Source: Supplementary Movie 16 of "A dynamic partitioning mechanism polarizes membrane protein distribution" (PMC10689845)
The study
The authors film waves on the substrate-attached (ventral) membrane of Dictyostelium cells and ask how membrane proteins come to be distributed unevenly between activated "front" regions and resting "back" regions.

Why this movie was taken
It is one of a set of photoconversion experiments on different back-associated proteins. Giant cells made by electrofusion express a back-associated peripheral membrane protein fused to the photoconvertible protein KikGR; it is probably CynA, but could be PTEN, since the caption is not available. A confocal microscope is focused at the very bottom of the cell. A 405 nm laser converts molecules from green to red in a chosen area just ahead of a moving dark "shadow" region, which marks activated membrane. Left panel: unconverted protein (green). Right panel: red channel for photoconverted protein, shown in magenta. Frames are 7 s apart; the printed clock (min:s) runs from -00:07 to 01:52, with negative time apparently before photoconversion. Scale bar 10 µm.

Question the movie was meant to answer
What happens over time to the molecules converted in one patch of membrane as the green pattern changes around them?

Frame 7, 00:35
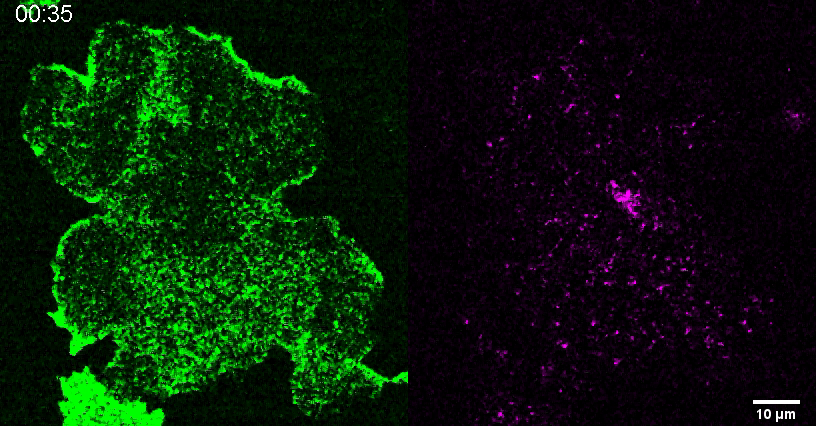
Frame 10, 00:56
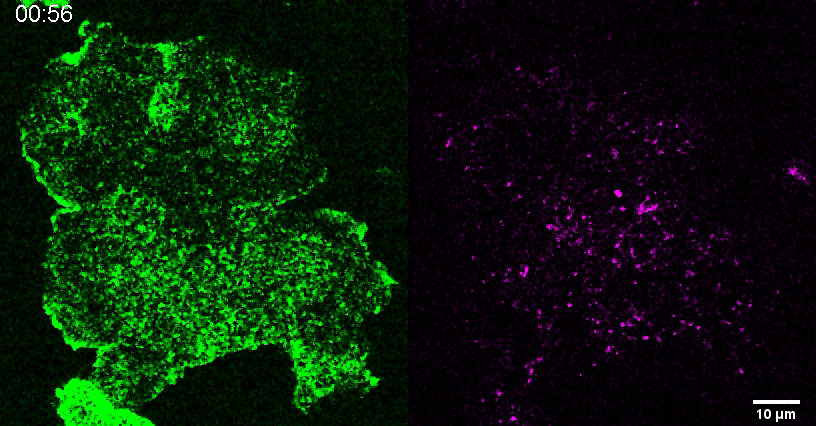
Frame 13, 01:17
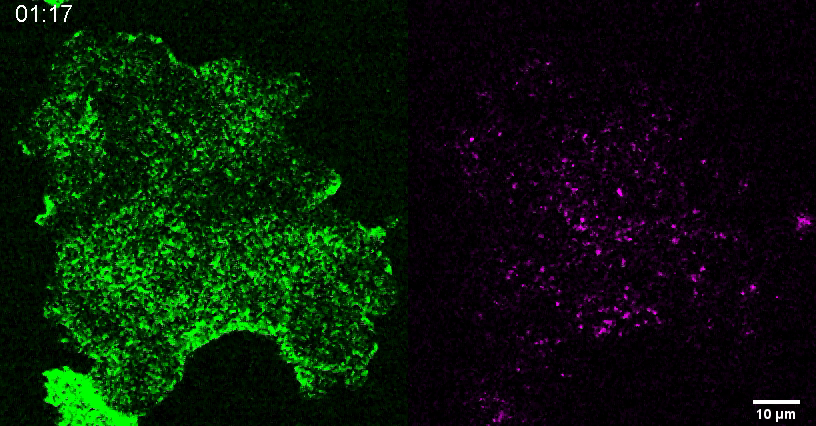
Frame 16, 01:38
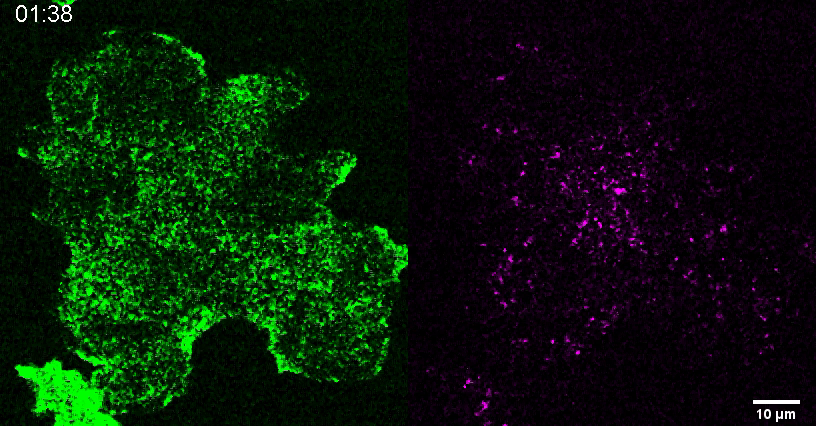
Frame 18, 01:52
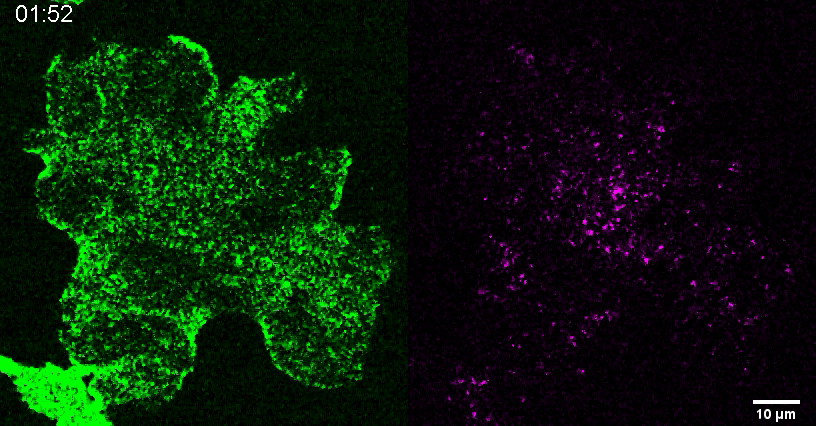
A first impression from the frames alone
Tagged protein returns preferentially to the waist after its membrane has been depleted. The waist is largely depleted of both forms around 01:17, then refills. Tagged puncta become densest there by 01:38-01:52, while distant protein-rich membrane keeps a low tagged share. A well-mixed cytosolic pool should give the same tagged share everywhere. Probable causes are short hops with rebinding nearby, slow cytosolic mixing in a very flat giant cell, or retention in the thicker cell body above the waist.

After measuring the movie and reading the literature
Tagged PTEN comes back near where it was marked
In the one cell filmed, a membrane patch that lost the protein PTEN during an activity wave refilled with many of the laser-tagged copies, while distant membrane refilling at the same time gained almost none, so the tagged molecules had stayed nearby; how they stayed is untested.

This rests on one PTEN cell and one refilling event. Tests that would settle the cause (converted free cytosolic KikGR, imaging in depth, more PTEN cells) are not available.

The protein is PTEN, a back-associated protein thought to alternate between membrane and cytosol. A patch of about 9 × 9 µm at the waist of a giant cell was turned red as activity waves closed in. The paper says tagged PTEN vanished; its figure of this same cell ends at 84 s. The movie runs to 112 s.

Within 5 µm of the patch, green fell to a third to a half of its surroundings, then recovered. Red fell from 89 to 14, then rose to 41. The final red share is graded, 0.63 at the centre to 0.08 at 30-40 µm, which is bleed-through. Before marking, the centre stood at 0.06.

The sharpest test compares membrane that refilled with green at the same time. For equal green gain, membrane within 6 µm gained 0.54 red per green; beyond 18 µm it gained 0.09. A well-mixed pool cannot be the sole source of that refill.

The first reader's wording needs correcting. The share at the waist did not rise on refilling (0.59, then 0.56): red and green came back together from a pool that had stayed local. Nor was the cohort all gone beforehand: the red peak sat 7-8 µm to one side during the dip, and within 20 µm tagged signal stayed at up to two thirds of its start or more, an upper bound because the start was clipped.

How the tag stayed local is not shown. Published PTEN diffusion averages about 0.04 µm2/s, too slow for the spread to about 12 µm rms. A two-pool model with local cytosolic transport fitted better than lateral movement alone, 1.74 against 2.70, but had far more settings to choose from, and neither fitted fully. Release with nearby rebinding is my leading guess; lateral return and a tagged reservoir above the patch remain open.

Single-molecule PTEN hopping in Dictyostelium is the nearest known result, though its rebinding probability was small, 0.086. What is new is the scale: a cohort holding its place over 10-20 µm through one wave. The paper's own simulation already includes a slow cytosolic pool. The CynA cell does not repeat it: it lost most tagged signal and never refilled. The practical point is narrow: in this cell, red in the original square cannot by itself separate release from local redistribution.

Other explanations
Lateral return of PTEN that never left the membrane (30%). For: tagged excess within 20 µm stayed at up to 66-87% of its start, waist green never reached zero, long lifetimes, and a residual red patch beside the waist. Against: needs an effective D about ten times the published average. Not excluded.
Reservoir above the waist (14%): the 405 nm beam also converts cytosol, perhaps dorsal membrane, over the square. For: models with tagged cytosol at t=0 fit equally well. Against: still needs slow sideways mixing. One focal plane cannot test it.
Focus change or membrane lift-off (5%). For: red and green dip and recover together. Against: does not make the distance-graded ratio.
Bleed-through, display or noise (1%). Against: waist ratio was 0.06 before marking and 0.63 at the end; distant refill gave 0.09.
Well-mixed cytosolic pool as sole source of the refill: contradicted by the refill test, 0.54 against 0.09. It may still contribute.

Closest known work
Nearest: PMC4161299 (opened), single-molecule PTEN hopping in Dictyostelium; PTEN rebinds near where it vanished, wild-type rebinding probability 0.086. Same: local rebinding of the same protein. Differs: single molecules, short times, no waves. What is left as new: a tagged PTEN cohort keeping its place over 10-20 µm and two minutes while a wave empties and refills the patch, in one cell.
PMC6203803 (opened): PTEN lateral diffusion and shorter membrane lifetime at high PIP3; no cohort followed.
PMC3542079 (abstract only): three PTEN binding states and local front depletion.
PMC4671060 (abstract only): membrane hops of C2 domains in vitro.
PMC10689845, the source (opened): same cell, printed to 84 s, concludes disappearance. Later searches found no photoconverted-PTEN return.

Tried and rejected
Enrichment of red over green on refilling: rejected, share 0.59 then 0.56. Bleed-through: rejected by the pre-marking ratio and distant refill. Well-mixed pool as sole source: rejected. First background estimate was unstable between frames, so two others were used; the gradient held in each. Diffusion ranking against PKBR1 and Gβγ: dropped, unlabelled Gβγ scale bar and clipping (19-46%). Conservation of tagged protein: not claimed, given clipping and ±20% background dependence. Extension to shuttling proteins in general: dropped, as CynA lost most tagged signal.

